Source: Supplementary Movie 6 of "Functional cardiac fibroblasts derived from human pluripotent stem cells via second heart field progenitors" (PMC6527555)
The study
The authors make cardiac fibroblasts from human pluripotent stem cells. In this part they mix these fibroblasts, adult heart fibroblasts or skin fibroblasts with stem-cell-derived cardiomyocytes and test how each mixture affects electrical behaviour.

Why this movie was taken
It is the reference condition, a monolayer plated as 100% cardiomyocytes (from the H9-cTnT-GFP human embryonic stem cell line) with no added fibroblasts. Cells were plated as a drop on Matrigel-coated silicone sheet (18 × 18 mm) and loaded with FluoVolt, a membrane-voltage dye whose fluorescence normally rises when cells depolarise. Optical mapping at 37 °C, single grey-scale panel, very low resolution, so single cells are not resolved. The methods give 10 s recordings at 200 frames per second on an 80 × 80 pixel camera; this file is 48 × 41 pixels with many repeated frames, so its true frame interval is unsure. How grey levels were processed, and whether any pacing was used here, are not stated. No scale bar or clock.

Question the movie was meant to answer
Does membrane voltage change across the cardiomyocyte monolayer, and if so, with what pattern in space and time?

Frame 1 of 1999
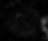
The system is a sheet of human cardiomyocytes made from embryonic stem cells, with no fibroblasts added, so any electrical behaviour should come mainly from the muscle cells and their coupling. In such cells generally, sodium and calcium channels open to depolarise the membrane, potassium currents restore it, and gap junctions pass current to neighbours, so that one cell's action potential can excite the next. Stem-cell-derived cardiomyocytes are immature and often fire spontaneously, so a wave could start without pacing. FluoVolt sits in the membrane and brightens on depolarisation; the experiment asks whether voltage changes across the sheet, and whether it spreads as an ordered wave. This sheet is the reference against which fibroblast mixtures are judged.

At this moment most of the sheet gives a uniformly low FluoVolt signal, consistent with cells at rest between beats, with only faint patches that may reflect uneven dye loading or cell density. A much stronger signal is confined to a band along one side. Those cells could be depolarised, but the band could equally be a fixed, dye-rich or thicker region, or contraction artefact. Because the grey-level processing is unknown, a single frame cannot separate these; a signal that rises, falls or travels would favour electrical activity.

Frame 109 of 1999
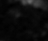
The cardiomyocytes are changing state in sequence, as expected of an electrically active sheet. The band of strong FluoVolt signal fades first at its upper end; as it does, a patch farther down lights near frame 37, and this too is nearly gone by now. That rules out a purely fixed dye-rich region. The band cells were probably repolarising, though an active zone leaving the field, or contraction moving the cells, could look similar.

Meanwhile other cells brighten along the upper margin. One small patch lights near frame 29 and later dims. A second, beyond a quiet gap, rises from about frame 65, and its neighbours follow in turn toward the right until a broad zone reaches the corner near 101. This ordered recruitment suggests depolarising current passing between neighbours, probably through gap junctions; whether the first patch belongs to the same wave cannot yet be told.

Inside the sheet FluoVolt is only now starting to rise faintly near the upper-left edge, around a faint fixed patch that probably reflects uneven loading. The central cells there may be starting to depolarise, apart from the active margin. The uncertain frame interval prevents a conduction speed.

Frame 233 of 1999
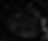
The main cardiomyocyte sheet, quiet until now, fires one action potential as a unit. FluoVolt first rises in the upper left, which is clearly active at frame 113 while the lower and right rims are still at rest; by 125 the whole rounded area is high. Excitation therefore entered at the upper left and swept toward the lower right, with about 10 frames between the first and last cells, probably relayed by gap junctions. The signal then declines slowly to about frame 192 and collapses by 233. That shape fits an upstroke, a plateau probably held by calcium current, and potassium-driven repolarisation. If the file spans the 10 s recording, this lasted about half a second, plausible for such cells. The upper-left part also fades ahead of the upper-right rim, partly because it fired earlier. The brighter and darker patches within the plateau probably reflect cell density or dye loading.

Outside the sheet, the upper marginal zone fades while activity appears beside the right edge near frame 167 and extends downward by 187, across a dark gap. This slower margin signal therefore seems separate from the main beat; sparse, poorly coupled cells or motion could explain it.

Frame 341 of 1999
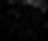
The main cardiomyocyte sheet has finished repolarising and rests between beats: its FluoVolt signal stays near baseline from about frame 251 onward, apart from one small fixed patch that probably reflects dye loading. Potassium currents probably hold these cells negative while their sodium channels recover from inactivation.

The marginal cells, meanwhile, repeat their earlier sequence. Activity fades down the right edge, a lower patch lights near frame 242, and this too has faded by about frame 323. Before it ends, small patches near the upper margin brighten, the top edge among them by 269, and the active zone reaches the upper-right corner by 305 and starts down the side by 341. This resembles the start of the movie and frame 109, so the margin recurs roughly every 200 frames, or about 1 s if the file spans 10 s. Repeated firing from an unseen pacemaker or re-entry around the sheet could explain this; no complete circuit is visible. The margin's return without an immediate central beat suggests weak or delayed coupling.

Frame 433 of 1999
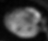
The main cardiomyocyte sheet fires a second action potential, so it beats repeatedly rather than once. FluoVolt jumps across most of it between frames 341 and 356, about 233 frames after the first beat (roughly 1.2 s if the file spans 10 s), then declines gradually through 433, consistent with a calcium-supported plateau. The upper-left cells are at their brightest by 353, the left cells by 357, and the lower and upper-right rims nearer 361. Excitation again swept from the upper left toward the lower right, probably passed on by gap junctions. The same bright and dark patches return, favouring fixed differences in dye or cell density.

The marginal zone continues beside the right edge, lighting near 371 above and 390 below, much more slowly than the main wave. Its link to the sheet looks loose: the zone neared the upper-right corner about 15 frames before the first beat but about 50 before this one. Variable conduction could explain that, or separate rhythms; the early activation on the sheet's upper left argues against direct entry from that corner.

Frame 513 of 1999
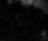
The main cardiomyocyte sheet ends its second action potential and returns to rest. FluoVolt still holds a falling plateau at frame 446, drops most of the way by 460 and is near baseline by 473, probably as calcium current wanes and potassium currents take over. The beat lasted about 100 frames, much like the first. The lower and upper-right rims are last to fade; for the lower rim this matches its later activation, so repolarisation partly follows the order of excitation.

The marginal cells start another cycle while the sheet rests. Along the right, the upper stretch has faded by about 470 just as a separate lower patch lights near 463. A top-edge patch brightens from about 460, activity spreads toward the upper-right corner by about 500, and a separate patch appears farther left at 513. Marginal activity now reaches the corner without an immediate central beat, so the two do not fire in fixed step. The top margin repeats about every 200 frames and the sheet's one interval was about 233, so they may run independently.

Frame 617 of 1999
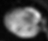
The main cardiomyocyte sheet fires its third action potential, and this time the wave is caught partway across. At frame 582 the upper-left cells are already depolarising while the lower and right rims are still near rest; by 600 FluoVolt is high everywhere. The lower and upper-right rims then outshine the upper left, so its early lead reflects timing, not heavier dye loading. This supports my earlier inference of spread from upper left to lower right, probably through gap junctions. By 617 the signal has barely fallen, consistent with an early plateau.

The beat again comes about 230 frames after the last, pointing to a steady spontaneous pacemaker in or near the upper left, or to undisclosed pacing.

The marginal cells fade along the top, and a right-side patch lights by 582 before the neighbouring sheet rim, so that rim did not trigger it. The sheet now fires later after margin activity reaches the corner than in earlier cycles, strengthening the case for independent rhythms.

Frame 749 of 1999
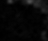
The main cardiomyocyte sheet completes its third action potential and returns to rest. FluoVolt sags gently from 617 to 661, then falls more steeply and is almost at baseline by 705, as expected when waning calcium current gives way to potassium-driven repolarisation. At 683 the upper-left cells have faded most, while the lower and upper-right rims still hold voltage. Recovery therefore again broadly follows activation order, and the beat, lasting just over 100 frames, is much like the earlier two.

The marginal cells start again while the sheet is still repolarising, and different groups keep different intervals. The top-edge patch reaches half its rise near 673, 200 frames after its last return, and activity nears the upper-right corner by 705 and moves down the side by 749; this group runs faster than the sheet and supports an independent rhythm. A lower-right patch comes and goes from about 684, 221 frames after its last lighting, and a separate patch farther left along the top returns near 740, about 230 frames after. Those two are closer to the sheet's interval, so loose coupling or a shared driver remains possible for them.

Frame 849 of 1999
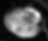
The main cardiomyocyte sheet fires its fourth action potential, and the wave repeats its route. FluoVolt is still at rest at frame 799. By 816 the upper-left and left cells are partly depolarised while the lower and right regions lag, and by 832 the whole sheet is high. The slight decline by 849 probably marks the early plateau, held largely by calcium current. The same stage of crossing was seen about 234 frames earlier, so both rhythm and entry side are reproducible. That favours one stable pacemaker at or beyond the upper left, or undisclosed pacing, with gap junctions relaying excitation.

The marginal cells beside the right edge light near 770 and the activity moves downward by 793, well before the sheet's upstroke. Because excitation then begins on the opposite side, direct triggering from this patch is unlikely. Its lead over the beat has grown from about 12 to about 48 frames, which favours independent timing.

A faint arc at the upper-right corner, across the dark gap, brightens together with the sheet at about 821, when the top margin is quiet. These could be cells coupled to the sheet, or the sheet's own light scattered from the edge of the preparation.

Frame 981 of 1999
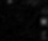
The main cardiomyocyte sheet finishes its fourth action potential and returns to rest. FluoVolt declines gently to frame 893, falls faster by 915 and is almost at baseline by 937, so a slow plateau again gives way to rapid recovery, probably as potassium currents outweigh waning calcium current. The upper-left cells are furthest along at 915 while the lower and upper-right rims hold voltage longest, as before. With a duration of just over 100 frames once more, repolarisation looks as reproducible as the rhythm.

The marginal cells along the top begin earlier in the sheet's beat this time: the top-edge patch lights by 871, during the plateau, whereas it appeared near the end of the third beat. It is thus still drifting against the sheet. The separate upper-left patch, however, returns near 975, again on the sheet's interval. A lower-right patch lights near 916, about 98 frames into the beat as in the third, before one higher on that side at about 970, so this is not a simple downward wave. Several groups with different coupling to the sheet, or motion as the sheet relaxes for the lower patch, could explain this.

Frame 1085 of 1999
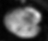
The main cardiomyocyte sheet fires its fifth action potential along the same route. FluoVolt is at rest at frame 1033. By 1050 the left and upper cells are partly depolarised while the lower rim and right interior lag, and by 1068 all are high. The small decline by 1085 fits an early plateau. The same stage of crossing came at 582 and 816, so the interval is a steady 234 frames, favouring one stable driver and reliable gap-junction spread.

The marginal cells beside the right edge keep a shorter rhythm. The patch there lit near 572, 770 and again near 970, about every 200 frames, so its lead over the sheet's upstroke has grown from about 12 to 80 frames. A top-edge patch at 1068, following 871, fits too. Independent pacemaking therefore looks likely for both. The upper-left patch, however, again precedes the beat by about 75 frames and fades as it starts. It may share the sheet's driver, or reflect motion.

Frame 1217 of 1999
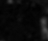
The main cardiomyocyte sheet completes its fifth action potential and returns to rest. FluoVolt declines gently from 1085 to 1129, drops steeply by 1151 and is at baseline by 1173, so the plateau again gives way to rapid recovery, probably as potassium currents overtake waning calcium current. At 1151 the upper-left cells have recovered most while the lower and upper-right rims still hold voltage. The same stage came about 100 frames after the wave crossed in beats three and four, so beat duration is as stable as the interval.

The marginal cells light in the lower right at 1151, then higher on that side at 1173, and the stretch between fills by 1195. Two separate starting groups fit this better than one downward wave. The higher patch returns after just under 200 frames, ever earlier relative to the sheet, which supports independent pacemaking and argues against sheet motion as its cause. The upper-left patch reappears at 1217, still on the sheet's roughly 234-frame rhythm; a shared driver or motion remains possible there.

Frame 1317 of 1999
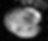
The main cardiomyocyte sheet fires its sixth action potential along the same route. FluoVolt is at rest at frame 1267. By 1284 the left and upper cells are strongly depolarised while the lower rim and right side lag, and by 1300 these have caught up. The slight decline by 1317 fits an early plateau, probably held by calcium current. The wave is again partway across about 234 frames after the last crossing, so pacing site and coupling remain stable, whether the driver is spontaneous or undisclosed pacing.

The marginal cells drift further out of step. Right-side activity has nearly faded by 1267, before the sheet fires, whereas it was just lighting at the third beat. The top-edge patch lights by 1284, with the upstroke, rather than late in the beat as at 683. Both shifts support a faster, independent rhythm. The upper-left patch dims by 1267, before the sheet's upstroke is visible, so contraction from this beat probably did not start its fade; a shared driver remains possible.

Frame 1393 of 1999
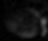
The main cardiomyocyte sheet repolarises from its sixth action potential. FluoVolt sags gently to frame 1355, falls faster by 1368 and is near baseline by 1393, probably as waning calcium current gives way to potassium currents. At 1380 the upper-left cells have recovered most, while the lower and upper-right rims hold voltage longest, about 100 frames after the wave crossed. Order and duration of recovery are thus unchanged.

The marginal cells on the right light in reverse order this time: the higher patch appears at 1368 and the lower one at 1380, whereas the lower led at 1151 and 1173. The stretch between them fills by 1393, about 20 frames after the higher patch as usual, though two activity fronts may also meet there. The higher patch keeps a rhythm of roughly 200 frames, but the lower patch has appeared about 98 frames into each of the last four beats, 230–234 frames apart. My independent, faster rhythm therefore should not be extended to the whole margin: the lower group may be loosely coupled to the sheet, or reflect its relaxation.

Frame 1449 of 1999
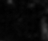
The main cardiomyocyte sheet completes its sixth repolarisation and rests between beats. The lower and upper-right rims lose nearly all their remaining FluoVolt signal between frames 1393 and 1402, and the sheet stays at baseline after 1412, probably because potassium currents hold these cells negative while their sodium channels recover.

The right marginal cells behave differently, fading slowly rather than collapsing. The higher patch, lit first, dims from 1402 and is faint by 1440, while the lower patch peaks near 1402 and still glows at 1449. Signal also extends outward beside the lower patch from 1412. This order fits downward spread at least as well as my suggestion of two meeting fronts. Staggered firing of unresolved, weakly coupled cells could blur the decay, and motion remains possible.

The upper-left patch faintly lights at 1440 and is clear by 1449, again about 234 frames after its last return. The sheet has been quiet for about 30 frames by then, so a shared driver gains some support over motion, although mechanical relaxation can outlast repolarisation.

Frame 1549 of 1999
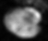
The main cardiomyocyte sheet fires its seventh action potential. FluoVolt is still at baseline at frame 1499; by 1516 the left and upper cells are partly depolarised while the lower rim and right side lag, and by 1532 the whole sheet is high. The slight decline by 1549 fits an early plateau. The interval is again about 234 frames, so the driver and gap-junction spread probably remain stable.

The top-edge marginal patch now lights by 1482, before the upstroke, about 200 frames after its last return. Activity has spread rightward by about 1505, just before the sheet fires, much as at the first beat. The arc at the upper-right corner brightens with the sheet itself at 1516, as it did at the fourth beat. Seven marginal cycles of about 202 frames last almost as long as six sheet intervals, so two unlinked rhythms would realign here; a shared pacemaker is not needed to explain the early coincidence.

The upper-left patch again begins to fade before the upstroke, so this beat's contraction did not cause its fading.

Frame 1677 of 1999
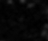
The main cardiomyocyte sheet completes its seventh action potential and returns to rest. FluoVolt sags gently through frame 1592, is well down at 1613 and has nearly collapsed by 1634, the usual slow plateau followed by rapid, probably potassium-driven recovery. At 1613 the upper-left cells are again furthest along, about 100 frames after the wave crossed, so order and duration of recovery hold.

The right marginal cells fire during this beat, now in order from top to bottom. The higher patch lights near 1566 and the stretch below it near 1588, about 20 frames later as in earlier cycles, which supports downward spread between those two. The lowest patch follows near 1608, about 90 frames into the beat instead of 98. It thus starts slightly before the sheet collapses, so my suggestion that it reflects relaxation looks unlikely, and its link to the sheet looks weaker. Arrival of the downward wave may have brought it forward.

By 1677 the upper-left patch is back on its roughly 233-frame rhythm, while the top-edge patch is returning after about 200. The two now overlap, whereas the upper-left patch led last time, so these marginal groups probably follow different pacemakers.

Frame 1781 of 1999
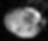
The main cardiomyocyte sheet fires its eighth action potential, caught earlier in its upstroke than most previous beats. At frame 1746 FluoVolt has risen only modestly, across a broad upper-left and left-central area, while the lower rim and right side remain at rest. By 1764 the whole sheet is depolarised, and the slight decline by 1781 fits an early plateau. The active area looks brightest inside the sheet, but relative to each region's own plateau the cells at the upper-left edge rise first. The movie therefore cannot separate a focus at that edge from entry just beyond it, or undisclosed pacing. Its interval is about 232 frames, so drive and gap-junction spread probably remain stable.

The marginal cells along the top recruit neighbours rightward by 1712 and reach the corner by 1746, while the upper-left patch again begins to fade before the sheet's upstroke. The right-side patch lights near 1761, about 195 frames after its last onset. It now trails the sheet's upstroke by only about 11 frames instead of about 48, further supporting an independent, faster rhythm there.

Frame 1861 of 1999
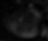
The main cardiomyocyte sheet completes its eighth action potential and is almost back at rest. FluoVolt declines gently from 1781 to 1834, roughly halves by 1848 and is near baseline by 1861, which again fits a calcium-supported plateau giving way to potassium-driven recovery. At 1848, about 100 frames after the upstroke began, the upper-left cells have recovered furthest while the lower and upper-right rims hold voltage longest, so beat duration and recovery order remain stable.

The right marginal cells pass activity downward during the plateau. The stretch below the higher patch lights by about 1785, some 20 frames after it, as in every cycle so far. The lowest patch follows near 1821 and still glows at 1861 as the higher one fades. Its delay after the sheet's upstroke has now shortened from about 98 to 71 frames, so it is not locked to the sheet. It may be brought forward when the downward wave reaches it, but it does not simply follow that wave: in earlier cycles it fired before or long after.

A top-edge patch is faint from 1834 and clear by 1861, and another lights beside the sheet's upper-right rim, so the next marginal cycle is probably beginning as the sheet recovers.

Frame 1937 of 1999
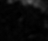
The main cardiomyocyte sheet finishes its eighth repolarisation and rests. The lower and upper-right rims lose nearly all their remaining FluoVolt signal between frames 1861 and 1874, and only faint, mostly fixed patches persist to 1937, probably because potassium currents hold these cells negative before the next beat. At the established interval, that beat would be due near frame 1980.

The marginal cells run another cycle meanwhile. The top-edge patch climbs slowly from about 1870 to 1905, then neighbours to its right rise much faster by 1912, and activity reaches the upper-right corner by 1937. The slow climb could be gradual pacemaker depolarisation or slow local spread, followed by faster relay between cells. The upper-left patch lights by 1912, about 232 frames after its last return. It led the top-edge patch two cycles ago, overlapped it last time and now trails it, as expected if separate pacemakers run at about 234 and 202 frames.

The patch beside the upper-right rim stays lit to about 1901, then loses its outline as the top zone fills. A patch there has preceded the top wave by some 20–60 frames in earlier cycles too, often while the sheet rested, so it probably belongs to the marginal rhythm. Whether it helps start the wave cannot be told.

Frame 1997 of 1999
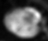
The main cardiomyocyte sheet fires its ninth action potential, almost exactly when the 234-frame rhythm predicted. At frame 1977 FluoVolt first rises faintly at the upper-left edge. By 1987 the left and upper cells are well depolarised while the lower and right regions lag, and by 1997 the whole sheet is high. The wave's start is again at the same edge, with gap junctions probably relaying current onward, though entry from just beyond it or undisclosed pacing remains possible. The first and last cells reach half of their rise about 10 frames apart, near 0.05 s if the file spans 10 s, so the all-cardiomyocyte sheet conducts as an orderly, repeating wave.

The right marginal cells light near 1953, about 191 frames after their last onset, and activity moves downward to 1987, the higher patch leading as in every cycle. They now lead the sheet's upstroke by about 33 frames, having trailed the last beat slightly, while the upper-left patch again fades beforehand. The right margin's faster rhythm therefore still looks independent.

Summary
The human cardiomyocyte sheet behaves as a coupled, rhythmically excitable tissue. FluoVolt reports eight complete action potentials, with half-rise near frames 118, 351, 585, 818, 1050, 1282, 1518 and 1750, and a ninth upstroke near 1985. The interval is 233 ± 2 frames, roughly 1.2 s if the file spans the 10 s recording. In every beat, cells at the upper-left edge depolarise first and the lower and right regions follow within about 10 frames (0.05 s), probably through gap junctions. Voltage then falls slowly and collapses after about 103 frames (0.5 s), consistent with a calcium-supported plateau ended by potassium currents. Recovery broadly follows activation order, with slightly longer action potentials in the lower-left, lower and upper-right regions. Between beats the sheet stays near baseline, as at frame 513. Beyond a dark gap, weaker marginal groups light at their own intervals: about 202 frames along the top, 198 down the right side, 223 (irregular) at the lower right, and 234 at the upper left. A spontaneous pacemaker probably drives the sheet, but undisclosed pacing cannot be excluded.

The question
Yes: membrane voltage changes repeatedly, and the main sheet fires as one ordered wave from the upper left toward the lower right. Frames 513 (rest) and 1085, 1549 and 1997 (depolarised) show the two states, and the kymograph shows nearly identical beats. Frames 113–121, 581–589, 816, 1516, 1745–1753 and 1977–1989 catch the wave crossing; recovery in similar order appears at 683, 1380 and 1848. The sheet's outline does not visibly move during a beat, which favours voltage over contraction as the source of its signal. Every region falls almost to zero at some time, so resting fluorescence has apparently been subtracted; brightness shows change in signal, not resting dye. Unknown frame timing and scale prevent firm conduction speed, action-potential duration or amplitude. The cause of the rhythm, and a quantitative comparison with fibroblast mixtures, lie outside this movie.

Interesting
First, the top and right marginal cells keep faster rhythms than the sheet, leading, matching or trailing it in different cycles. This could mean electrically isolated cardiomyocytes with separate pacemakers. Re-entry around the sheet is less likely, since no full circuit is seen and neighbouring groups differ in interval. I am confident of the drift, less of the cause. Wider-field mapping, a contraction blocker, connexin-43 staining and bridging or cutting the gap would test it.

Second, two marginal patches relate differently to the sheet. The upper-left patch lights about 75–80 frames before each upstroke (90 before the first) without drifting further, and is half faded as the beat starts, so it might share a driver or follow the previous beat. The lower-right patch fired about 98 frames after four successive upstrokes, then slipped earlier as the right-side wave caught up with it, as if weakly pulled by both. My confidence is low. Contraction block with ratiometric voltage imaging, then local ablation, would separate these.

Third, excitation repeatedly begins at the upper-left edge, suggesting a stable pacemaker focus there or just beyond. I am confident of the site, but not that it is spontaneous: no clear slow rise between beats is seen in these cells. Confirming that pacing was off, then blocking funny current with ivabradine, ablating the focus and staining for HCN4 would test this; funny current has been recorded in human stem-cell-derived pacemaker cardiomyocytes (PMC8245366).

